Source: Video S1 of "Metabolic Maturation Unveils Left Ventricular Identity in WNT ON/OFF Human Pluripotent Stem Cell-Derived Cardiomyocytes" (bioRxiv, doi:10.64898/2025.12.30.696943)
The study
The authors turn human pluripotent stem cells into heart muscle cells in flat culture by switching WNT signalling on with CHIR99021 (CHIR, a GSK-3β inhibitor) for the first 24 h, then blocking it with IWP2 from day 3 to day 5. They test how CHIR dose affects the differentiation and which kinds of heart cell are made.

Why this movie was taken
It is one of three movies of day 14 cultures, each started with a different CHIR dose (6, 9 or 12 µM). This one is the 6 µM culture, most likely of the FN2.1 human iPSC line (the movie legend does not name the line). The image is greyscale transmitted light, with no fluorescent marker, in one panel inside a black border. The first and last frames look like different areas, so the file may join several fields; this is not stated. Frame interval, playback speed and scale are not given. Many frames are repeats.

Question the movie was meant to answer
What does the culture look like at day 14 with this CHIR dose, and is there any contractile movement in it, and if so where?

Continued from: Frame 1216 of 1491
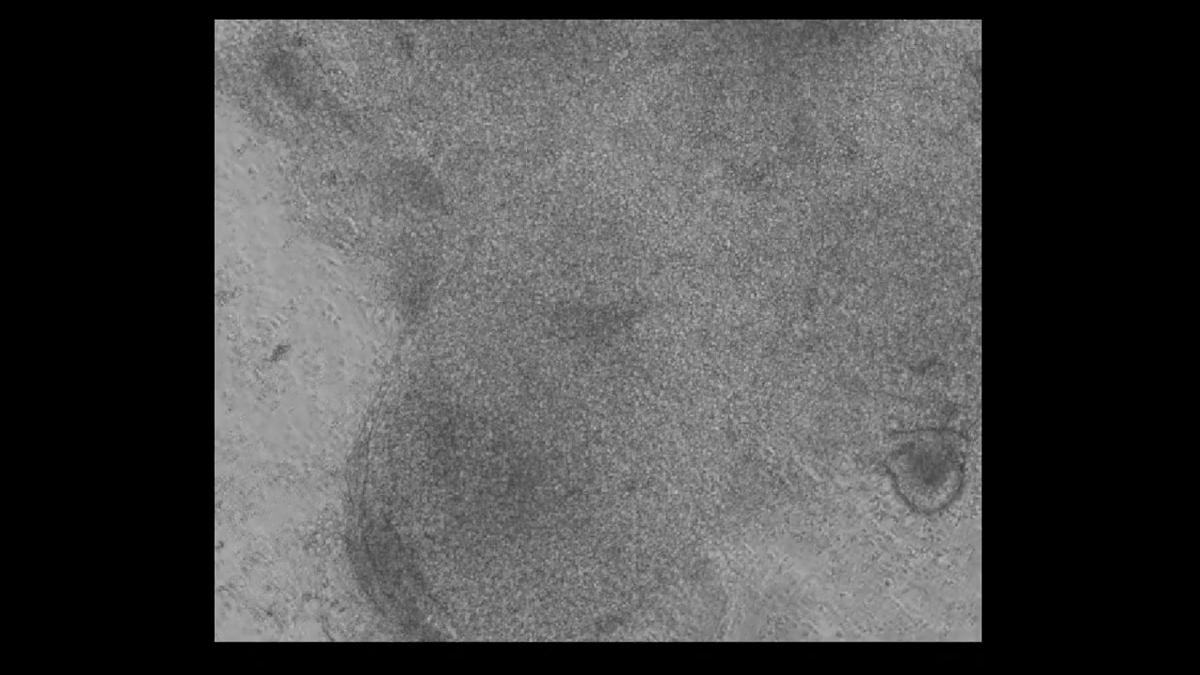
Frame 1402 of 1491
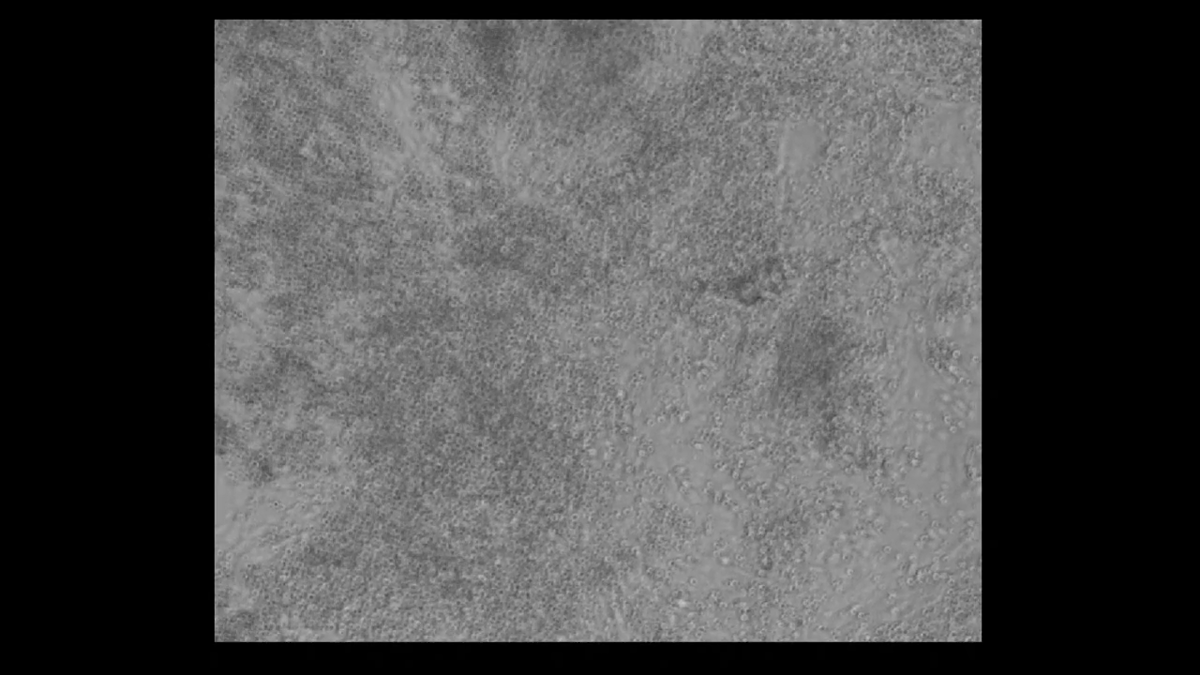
The thick sheet stays mechanically quiet through a longer steady view than the earlier pauses. Its bulging rim, dark patches and ring-edged body keep their shapes and spacing, so the sheet is probably held by sustained adhesion and tension. If a coordinated beat were spreading through it by gap junctions, the rim should be drawn inward and released, but neither is seen.

After stage travel, the culture shows a patchier region with no cords or sharp-edged masses. Dense, grainy areas grade into smooth, thin ones dotted with small rounded cells, and only one ragged clump and a diffuse dark patch look thicker. Cells here have probably condensed less, through lower local density or weaker collective pull. The rounded bodies may be cell tops, or loose or dying cells.

Once the view settles, the clump and patch keep their spacing, while a change in grain across the sheet fits refocusing. No beat is visible, but this last test is short.

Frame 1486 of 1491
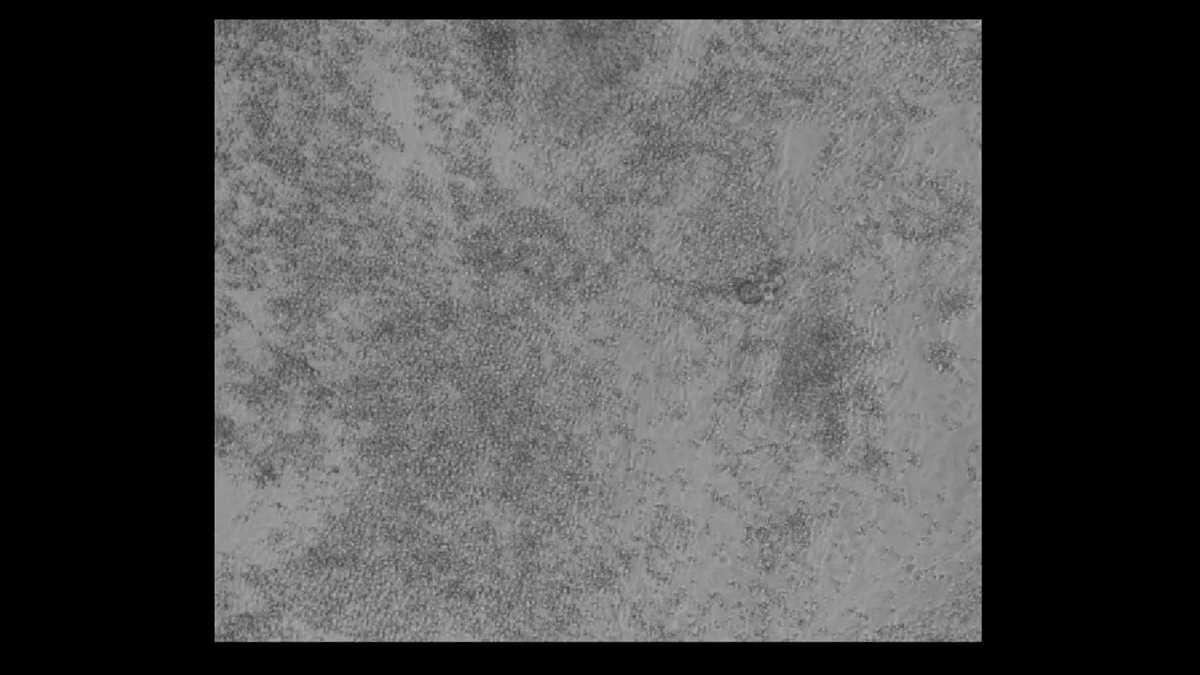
The patchier sheet stays mechanically quiet through a longer, steadier view, a better test than the short one before. The clump, the diffuse dark patch beside it and the distant dense areas keep their shapes and spacing, and the thin tissue between them is not tugged. Any cardiomyocytes here are probably too few, immature, electrically silent or uncoordinated to move the layer.

Refocusing early in the interval corrects the earlier reading of a ragged clump: it is a group of ring-edged round bodies, one larger than the rest, with a short strand running into the sheet. They are probably small fluid-filled cysts or vesicles, though swollen, dying cells are possible. Many round bodies on the thin layer fade, so they probably lie at another depth or were blurred grain.

Near the movie's end, this 6 µM culture has shown varied tissue but no contraction in any region that was held steady. Broad patches of tissue pull and release rhythmically in the sister 9 and 12 µM cultures, so the quiet here is a real difference between these filmed cultures. It argues against widespread beating at this dose in this culture, but cannot exclude silent cardiomyocytes, very weak or rare twitches, or beating outside the filmed fields.

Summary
CHIR inhibits GSK-3β, freeing β-catenin to drive stem cells toward mesoderm; IWP2 then blocks WNT secretion so that some mesoderm can become cardiac. Cardiomyocytes formed this way usually beat by day 14, as calcium release drives sarcomere shortening and gap junctions spread excitation.

This 6 µM culture showed varied architecture but no beat. Crowded sheets came first (frames 1-571), including aligned strands (373-427) and a fine, even mosaic (466-553). A cord crossed the uneven layer at 571-703. From 739, cells had condensed into dense masses, with linked nodes and cords at 889-1045, a node chain at 1051-1165, and a thick, continuous sheet at 1201-1315. A patchier, less condensed layer followed (1357-1486). Adhesion and steady actomyosin pull probably built the nodes and cords, although the movie did not show them forming. These differences are spatial, because the view travelled between regions. Large displacements carried landmarks together, and grain changes fitted refocusing or motion blur. Real times are unknown.

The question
The movie answers most of it. It clearly shows what the culture looks like: a heterogeneous layer, from flat sheets (frames 1-571) to dense masses, nodes and cords (739-1165), a thick sheet (1201-1315) and patchy tissue (1357-1486).

There is no contractile movement to locate. The best tests are the settled views of the first sheet (1-184), streaked sheet (325-424), mosaic (472-550), cord (658-700), masses (748-871), network (952-1039), node chain (1072-1162), thick sheet (1219-1312) and final region (1432-1489). None showed local shortening and recoil; a pull of about 0.1% of the view's width should have been noticed. By contrast, tissue in the 9 µM sister movie swings by about 0.25% of the width every 18 frames or so, and tissue in the 12 µM movie by more, about every 30 frames. At that pace, if the files play at similar speed, several beats would have fitted into most of these views. This argues strongly against widespread beating in the filmed areas, but not against silent cardiomyocytes. Very weak or rare twitches could be missed, some regions were seen only briefly, there is no marker, and one culture per dose cannot prove that dose is the cause.

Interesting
1. Dense nodes were linked by cords but did not beat (910-1165). They may be stromal condensations, or cardiomyocytes that are silent or uncoupled. The structure is certain; its identity is not. Troponin T, vimentin and connexin 43 staining, with calcium imaging and electrical pacing, would separate these options.

2. One cord ran straight between nodes (1051-1165) and a broad one bridged two thick nodes (889-907), whereas a thin one bent, split into fine strands and seemed to fork into the sheet (889-1045). Straight cords may carry more tension, and bent ones may be attached along their length. I have moderate confidence in this, although folds remain possible. Laser cutting and measuring recoil, with and without blebbistatin, would test it.

3. Ring-edged round bodies clustered in the patchy layer (1411-1486), and others sat on or beside thickened tissue (739-877, 1216). They may be fluid-filled epithelial cysts, suggesting non-cardiac fates, or vesicles or swollen, dying cells. Confidence is low. Confocal imaging with E-cadherin, ZO-1, lineage and cell-death markers could identify them, and counts across CHIR doses would test for a dose effect.

